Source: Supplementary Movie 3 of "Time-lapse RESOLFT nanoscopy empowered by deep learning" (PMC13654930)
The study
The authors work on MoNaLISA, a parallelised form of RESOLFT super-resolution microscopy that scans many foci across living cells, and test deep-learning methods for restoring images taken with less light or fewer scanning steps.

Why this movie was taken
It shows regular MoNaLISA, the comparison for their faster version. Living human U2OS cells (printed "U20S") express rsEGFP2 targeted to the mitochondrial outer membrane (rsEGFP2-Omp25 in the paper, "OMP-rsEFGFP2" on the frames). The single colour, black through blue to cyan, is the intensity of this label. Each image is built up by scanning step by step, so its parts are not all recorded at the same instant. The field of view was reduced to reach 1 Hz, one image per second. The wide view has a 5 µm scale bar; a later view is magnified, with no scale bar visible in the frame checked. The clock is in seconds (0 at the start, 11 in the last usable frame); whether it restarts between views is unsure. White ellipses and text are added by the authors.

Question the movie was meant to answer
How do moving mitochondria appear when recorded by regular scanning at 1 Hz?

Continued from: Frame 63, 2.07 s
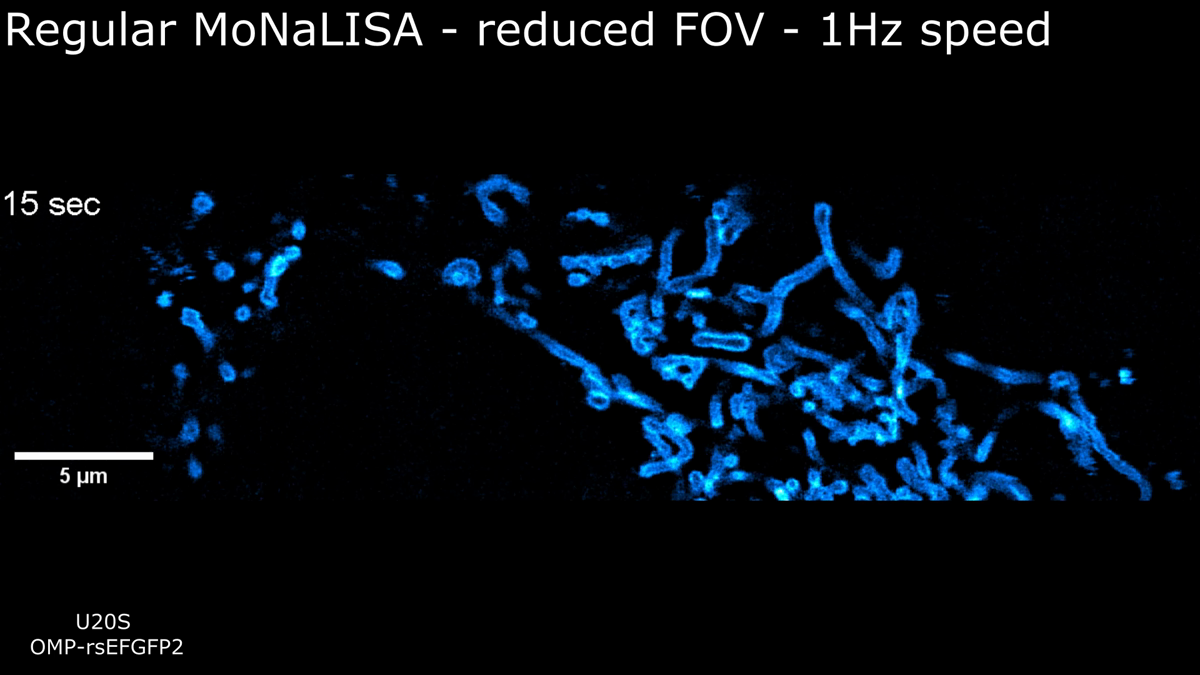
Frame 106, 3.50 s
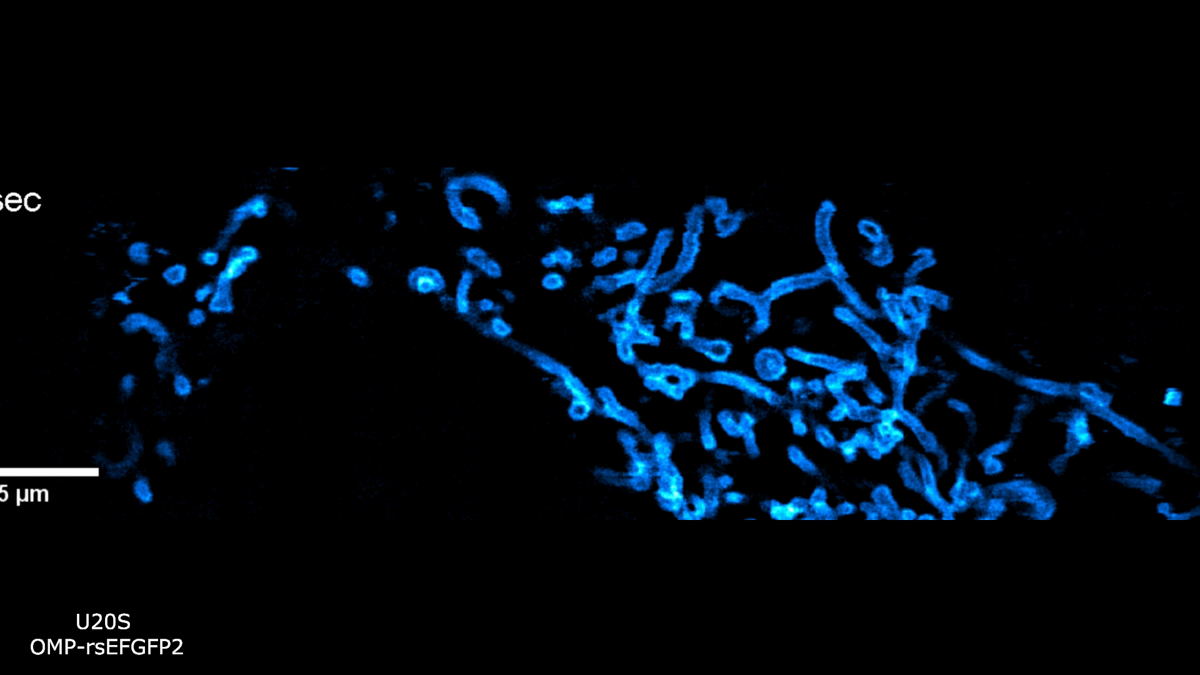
Between 15 and 19 s the long tubule's swelling appears to change partners. The link to its distal part weakens and is gone by 19 s, leaving the distal tubule with a free end, while a neck to the small mitochondrion brightens at 17 s and stays at 18 and 19 s. The faint link to the inner stretch is lost again. Fission beside a new fusion would look like this, but so would a loop twisting over a close neighbour, and no later scan can decide.

Inside the network, a neighbouring limb meets one end of the closed rod at 17-18 s and is apart again at 19 s, so this was a brief contact. The branched tubule's fork thickens from about 0.9 to 1.5 µm at 18 s and stays broad at 19 s as its side arm draws in. Its smooth outline in two scans makes folding, tilting or swelling likelier than movement alone. Near the network's upper edge, an irregular tubule blurs at 17 s and is a row of small beads by 19 s; separate pieces occupy this region at 0 s, so several mitochondria drifting apart are as likely as pearling or fission.

The movie then returns to the 0 s scan and enlarges it, so the sudden straightening of the long tubule and the return of the crisp round mitochondrion are not recovery.

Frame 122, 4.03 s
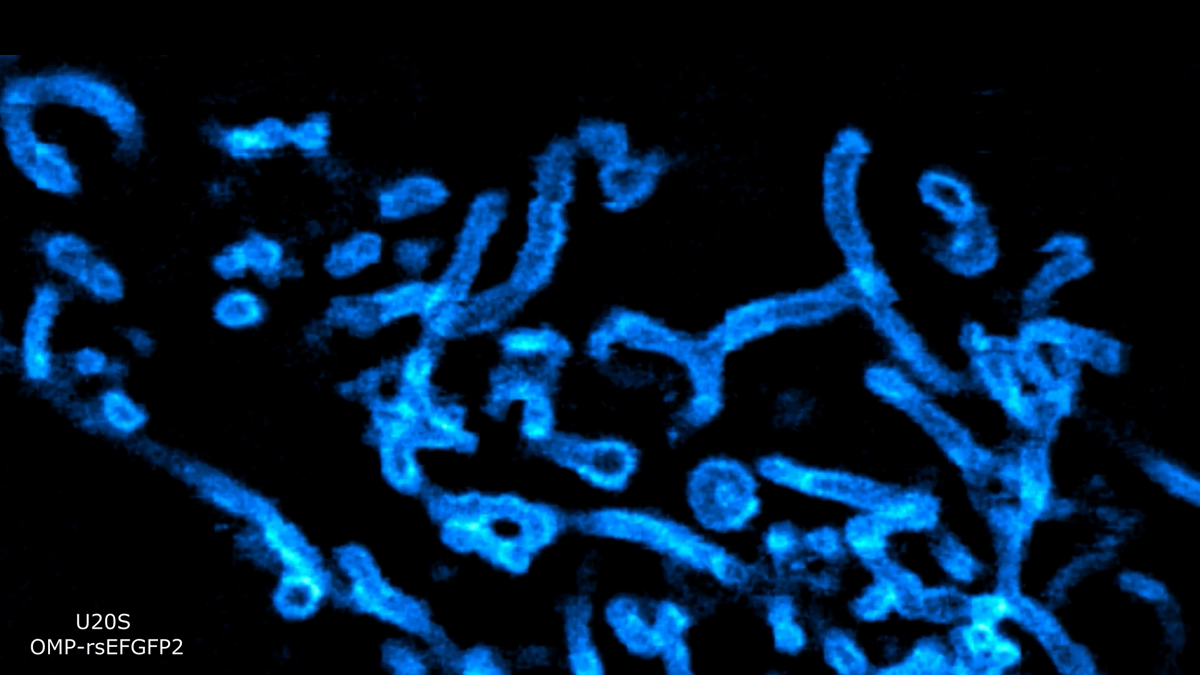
The mitochondria do not change here: the same 0 s scan is only being enlarged, so the apparent spreading is neither movement nor growth.

The enlargement does show the envelope better. Many tubules have paired outer-membrane edges around a dimmer core, and one club-shaped mitochondrion ends in a clear ring, probably a swollen or looped tip. The round organelle has a bright rim but a mottled, partly filled centre, as expected if the optical section also captures membrane above or below its lumen.

Inside the network, a mitochondrion wrapped around a hole meets its neighbouring tubule at a dim, narrow neck, which could be a constriction or two organelles end to end. The branched tubule's three arms meet without a gap, which favours a true junction, although brightness and outline jump along a straight edge beside the fork. That edge is probably a boundary between neighbouring scan areas, not a membrane boundary. Where the branched tubule meets the upright tubule, the signal is stronger, so overlap remains possible there. Serrated edges on the hooked mitochondrion suggest that it swayed during the scan.

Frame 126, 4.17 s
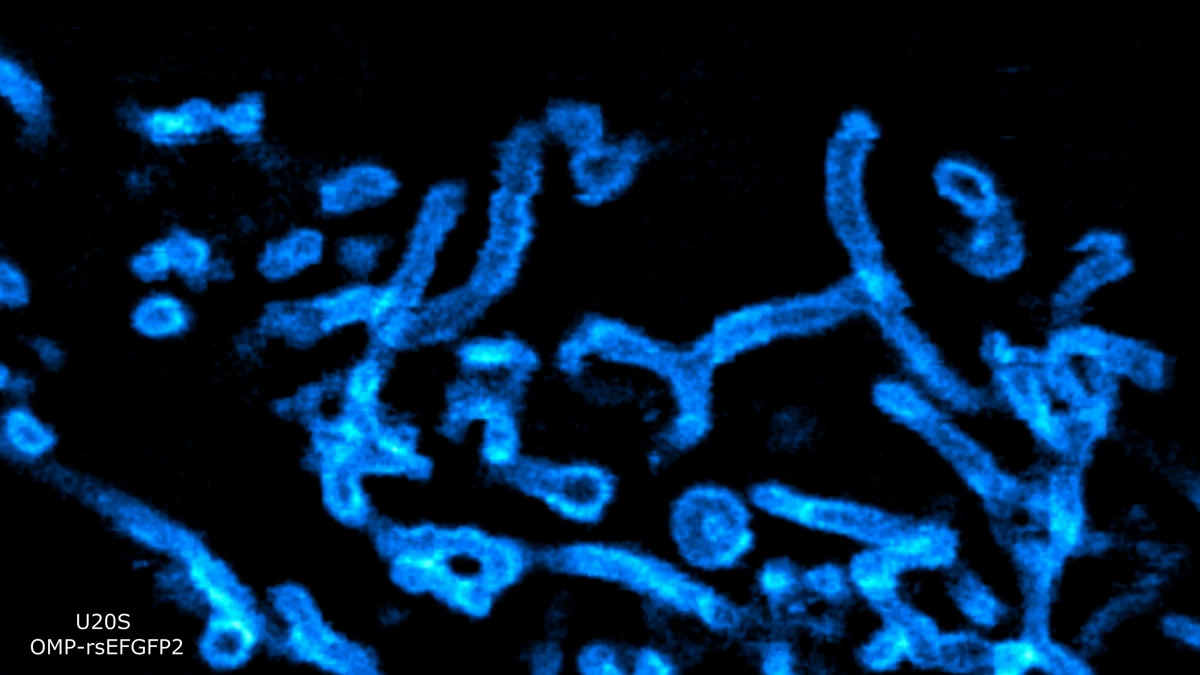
The mitochondria do not change over this interval: the 0 s scan is still being enlarged, and each organelle keeps its shape and its place relative to its neighbours. The widening gaps and the organelles leaving the view are therefore not transport or swelling.

The larger view does show how movement may disguise connections. Where the two long neighbouring tubules converge, their brightness changes abruptly along a straight edge, and the upright tubule has a small sideways step just below its meeting with the branched tubule's arm. Outer membrane rarely bends so sharply, so these organelles probably shifted while adjoining parts were being scanned. Whether the membranes are fused or only cross remains open at both sites. The ragged, star-shaped mass below the converging tubules is probably several overlapping or moving mitochondria, not one branched organelle.

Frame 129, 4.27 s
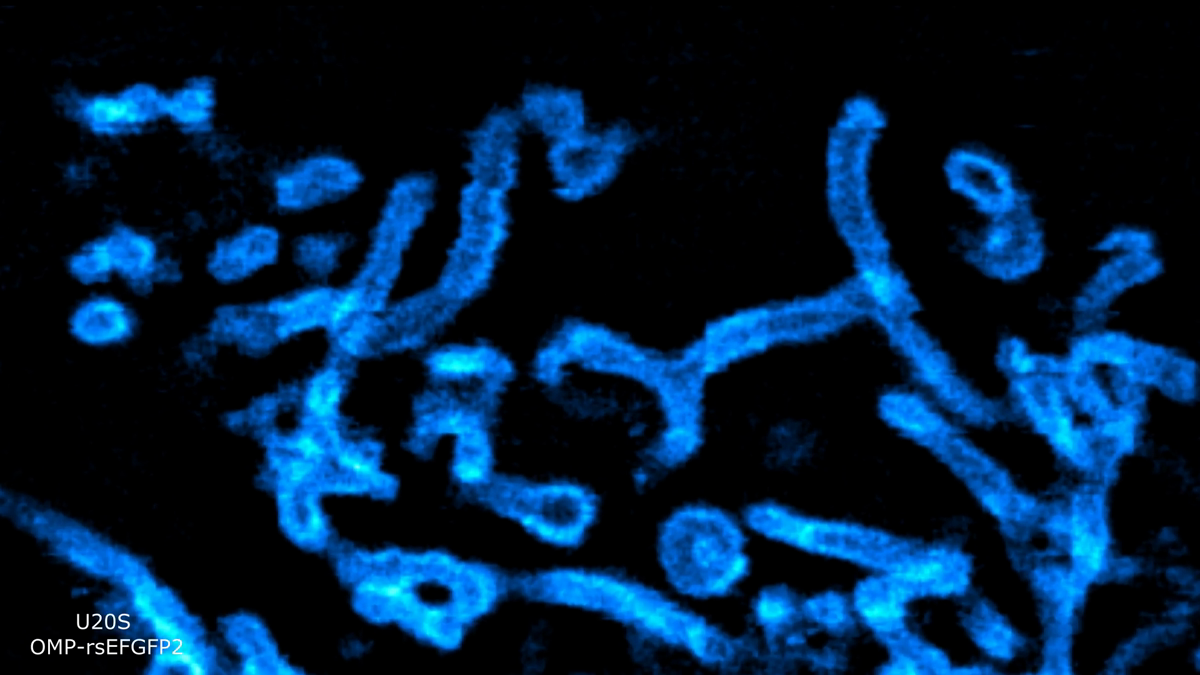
The mitochondria do not change here: the 0 s scan is still being enlarged, and every organelle keeps its outline and its neighbours, so the ring at the end of the tubule bordering the presumed nucleus leaves view without moving.

The larger view slightly strengthens the reading of the star-shaped mass as several mitochondria. Its lower limb has paired outer-membrane edges around a dimmer core and closes in a rounded end, as expected of an individual tubule tip or a tight bend, while its other arms are ragged and lack a clear envelope, probably because of overlap or movement during the scan. That rounded end almost touches the mitochondrion wrapped around a hole, with only dim signal between them. This could be a thin neck or just blur between close neighbours, so the apparent chain from the mass through the holed mitochondrion to the next tubule need not be one continuous organelle.

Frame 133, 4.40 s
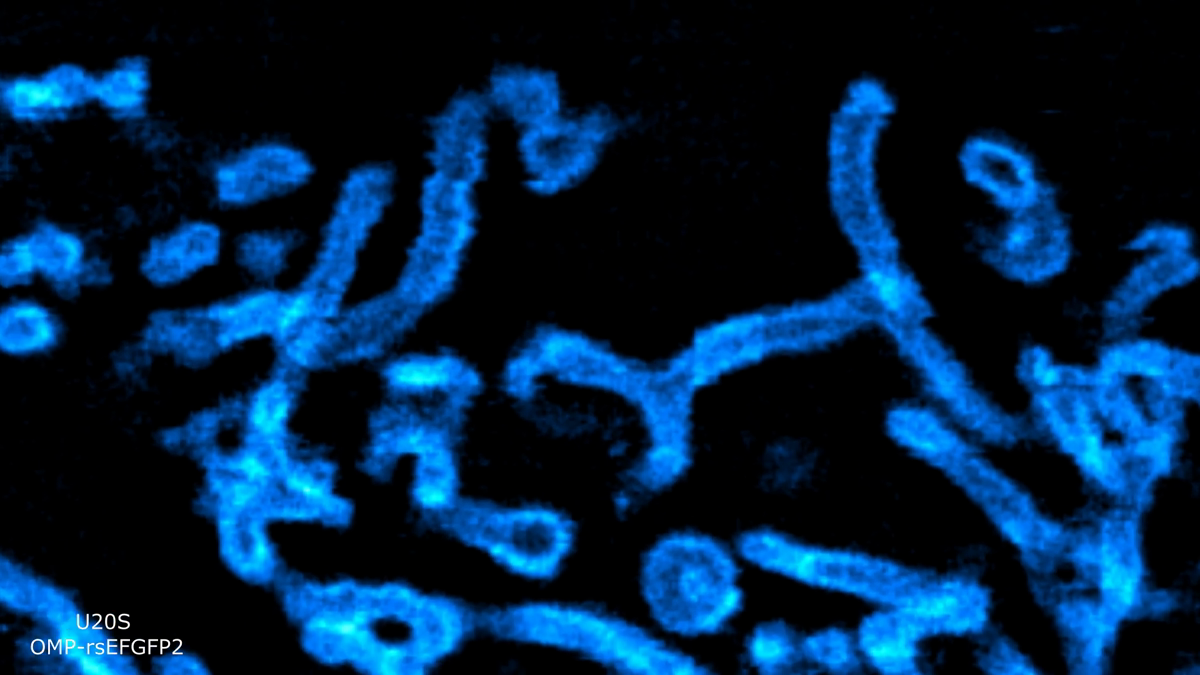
The mitochondria do not change here: the 0 s scan is still being enlarged, and every organelle keeps its shape and neighbours, so the small ring-like mitochondrion slipping out of view is not transport.

The larger view does suggest that the motion during this scan was local. Of the two converging tubules, the one with the hooked end has finely serrated edges along much of its length, while its straight neighbour and the branched tubule have much smoother outer membranes. Drift of the whole cell or stage should have roughened them all, so that organelle was probably being tugged or flexed on its own, by motors or by cytoplasmic forces. Uneven label could add some roughness.

The branched tubule's lower arm fades into a few dim specks rather than ending in a closed, rounded membrane. It therefore probably tilts out of the focal plane, and its true end is not seen.

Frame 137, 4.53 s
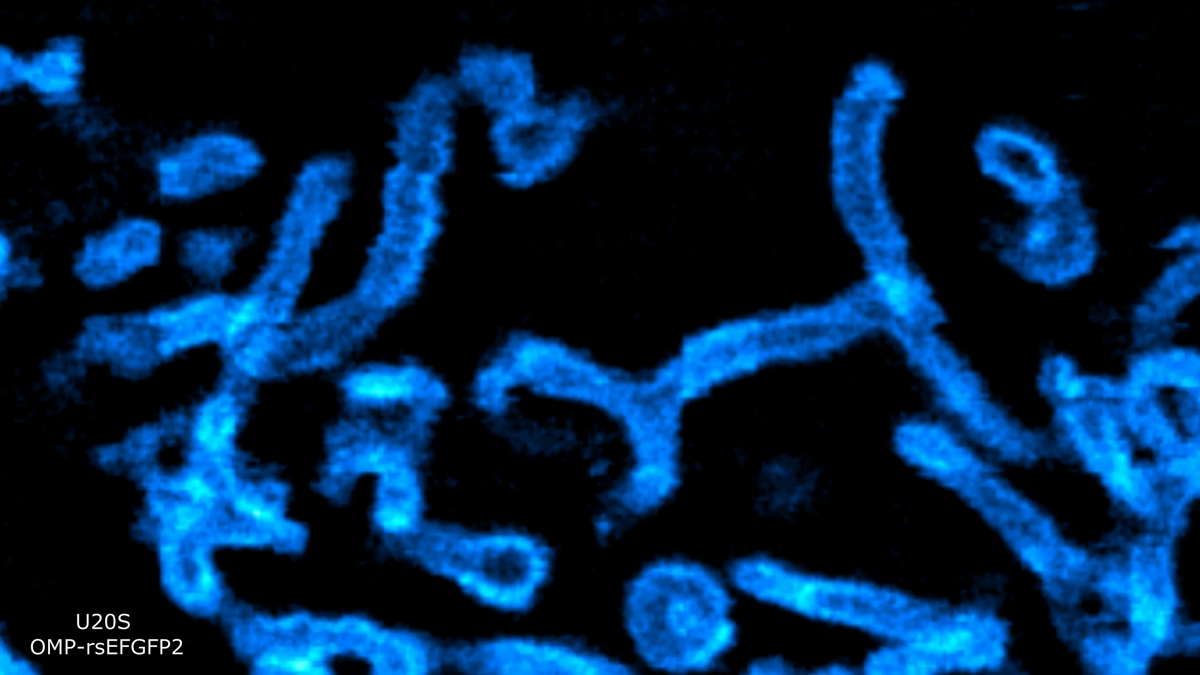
The mitochondria do not change here: the 0 s scan is still being enlarged, and each organelle keeps its shape and neighbours, so the fragments slipping out of view are not being transported.

The larger view does show that the curled mitochondrion next to the star-shaped mass is not evenly in focus. Its bright, compact cap gives way to a hazy middle with only a faint limb along one side, and the signal strengthens again in the arch below. A loop that leaves the focal plane between cap and arch would look like this, although two close mitochondria, or one moving during the scan, could too. Where the arch's bright foot meets the club-shaped mitochondrion's dimmer stem, the brightness drops sharply. The two touch or overlap in this image, but a shared outer membrane is not shown.

The ring beside the upright tubule likewise has a crisp envelope on one side and a blurred body on the other, probably because one organelle tilts, or two lie at different depths.

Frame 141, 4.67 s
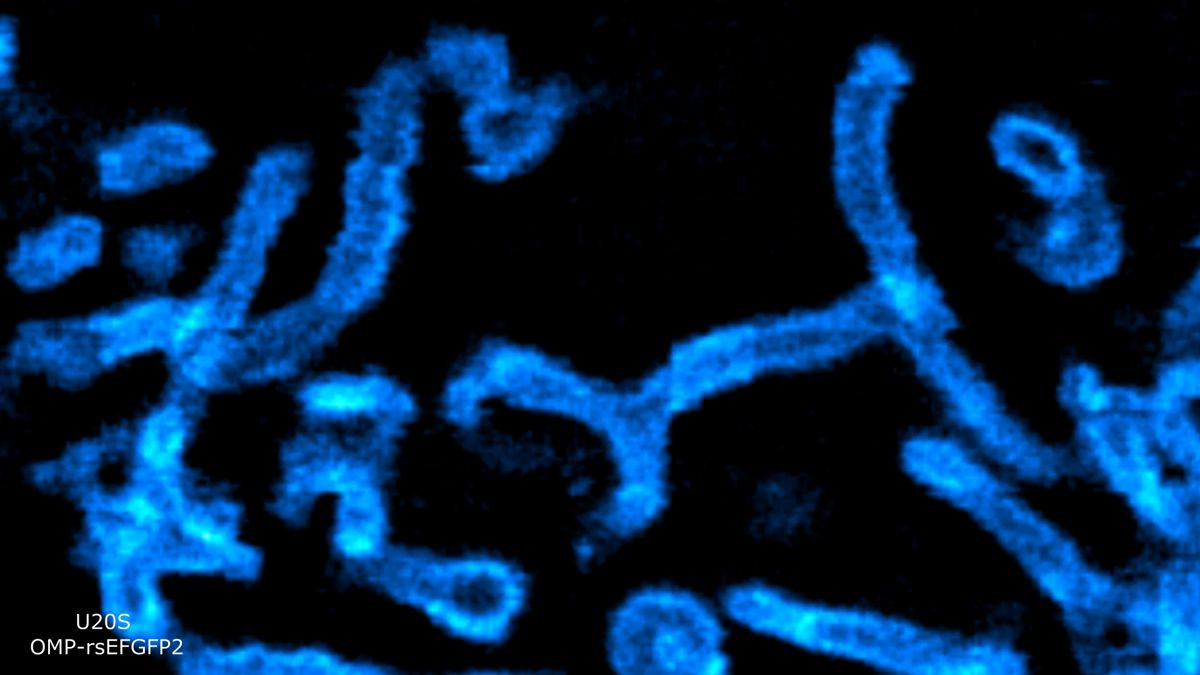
The mitochondria do not change here: the 0 s scan is still being enlarged, and every organelle keeps its shape and neighbours, so the star-shaped mass sliding toward the edge of the view is not transport.

The larger view shows that the converging tubules meet the star-shaped mass only through a short, narrow, dim stretch. A constricted tubule carries less outer membrane per unit length and would look like this, and in other work ER-wrapped constrictions of this kind often precede Drp1-driven fission. A tubule dipping out of focus, or blur between two separate ends, would look similar, so a pending division is only a guess.

Beside this stretch, the mass surrounds a small round gap that is about as dark as the cytosol outside, whereas the tubule cores keep some signal. The gap is therefore probably cytosol enclosed by a bent mitochondrion or by several overlapping ones, not a swollen lumen.

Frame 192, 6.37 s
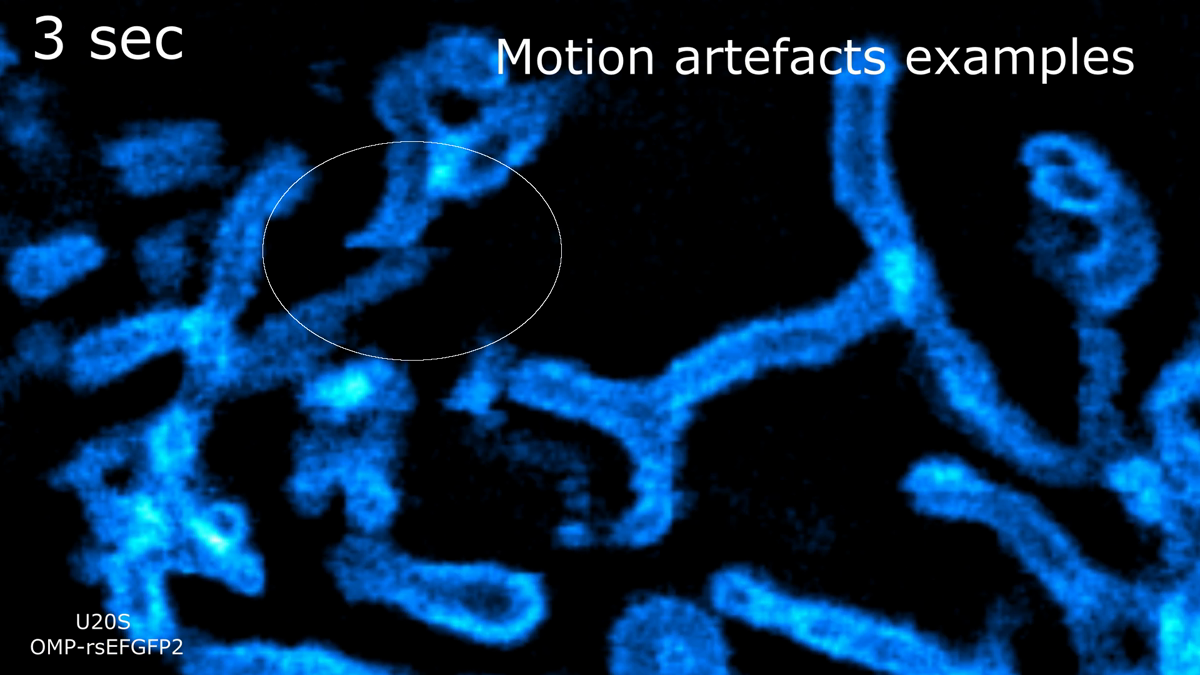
The hooked mitochondrion flexes strongly while its base, where it meets the straight tubule, stays put, as expected of a tubule held at one end and pulled or twisted at the other by motors and cytoplasmic forces. Its open hook curls into a loop around a dark gap by the scan labelled 3 s, with a bright spot where the limb meets the curl, more likely overlap than fusion. Its shaft looks cut, but the straight break shifts between scans, and in the scan labelled 2 s the same line also cuts the neighbouring curl. The authors circle both sites as motion artefacts. The two halves were therefore recorded before and after it moved, so this is not evidence of fission.

The upright tubule's sideways step disappears, confirming movement, while the branched tubule's fork holds. A thin tubule becomes continuous below the ringed mitochondrion, by extension or tilting into focus.

The enlarged view replays the earlier scans, but its clock runs one second ahead here: the scans labelled 1, 2 and 3 s are those taken at 0, 1 and 2 s.

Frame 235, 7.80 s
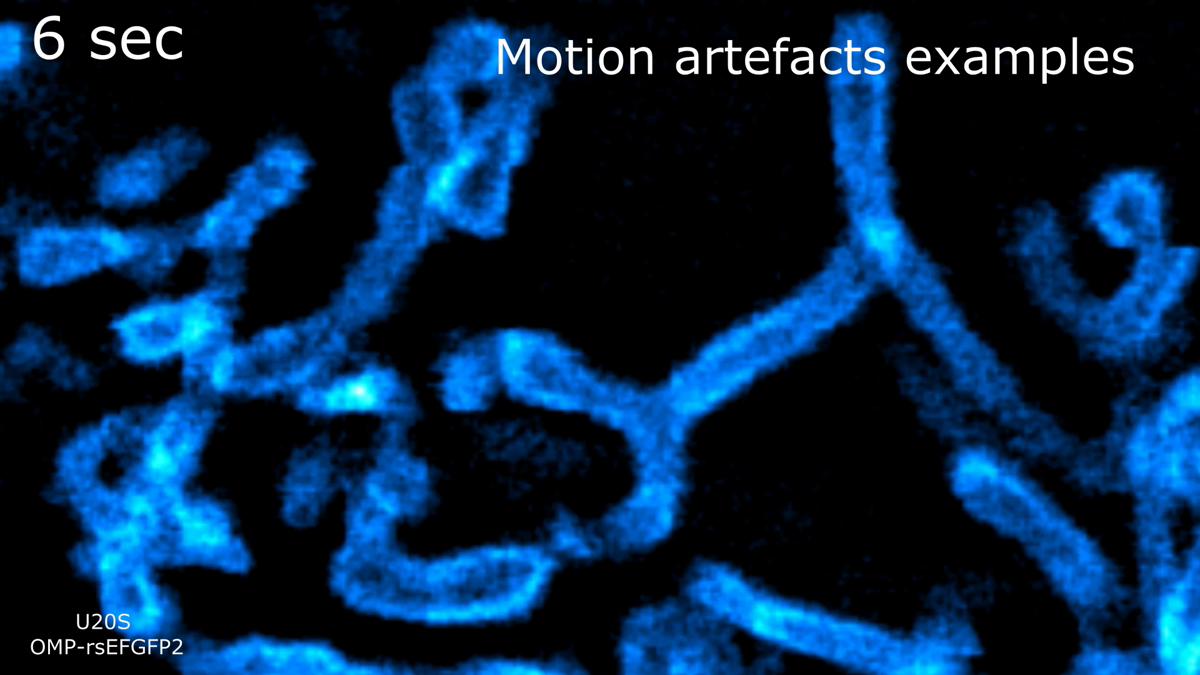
The hooked mitochondrion proves intact: in the next four scans, up to the label 6 s, its shaft runs unbroken to its base, confirming that the cut in the scan labelled 3 s came from movement during the scan and not from fission. The shaft straightens and its loop tightens, probably as motors or cytoplasmic forces twist a tubule that is held at its base. Two successive scans both carry the label 4 s (they are the 3 and 4 s scans), after which the label agrees with the earlier view.

The ringed mitochondrion uncurls into an open hook by the second scan labelled 4 s, then shows a clear second, dimmer limb at 6 s. Its sharp sideways break at 6 s is probably another movement artefact. The thin tubule beneath it shortens and fades, so the continuity I noted earlier was not kept, through retraction, detachment or tilting.

The bright meeting point of the upright and branched tubules shifts slightly while both stay joined, favouring a junction or tether over free crossing. The club-shaped mitochondrion now looks continuous with the curled one and is joined to the branched tubule's lower arm by a dim stretch. Fusion remains unproven at both sites.

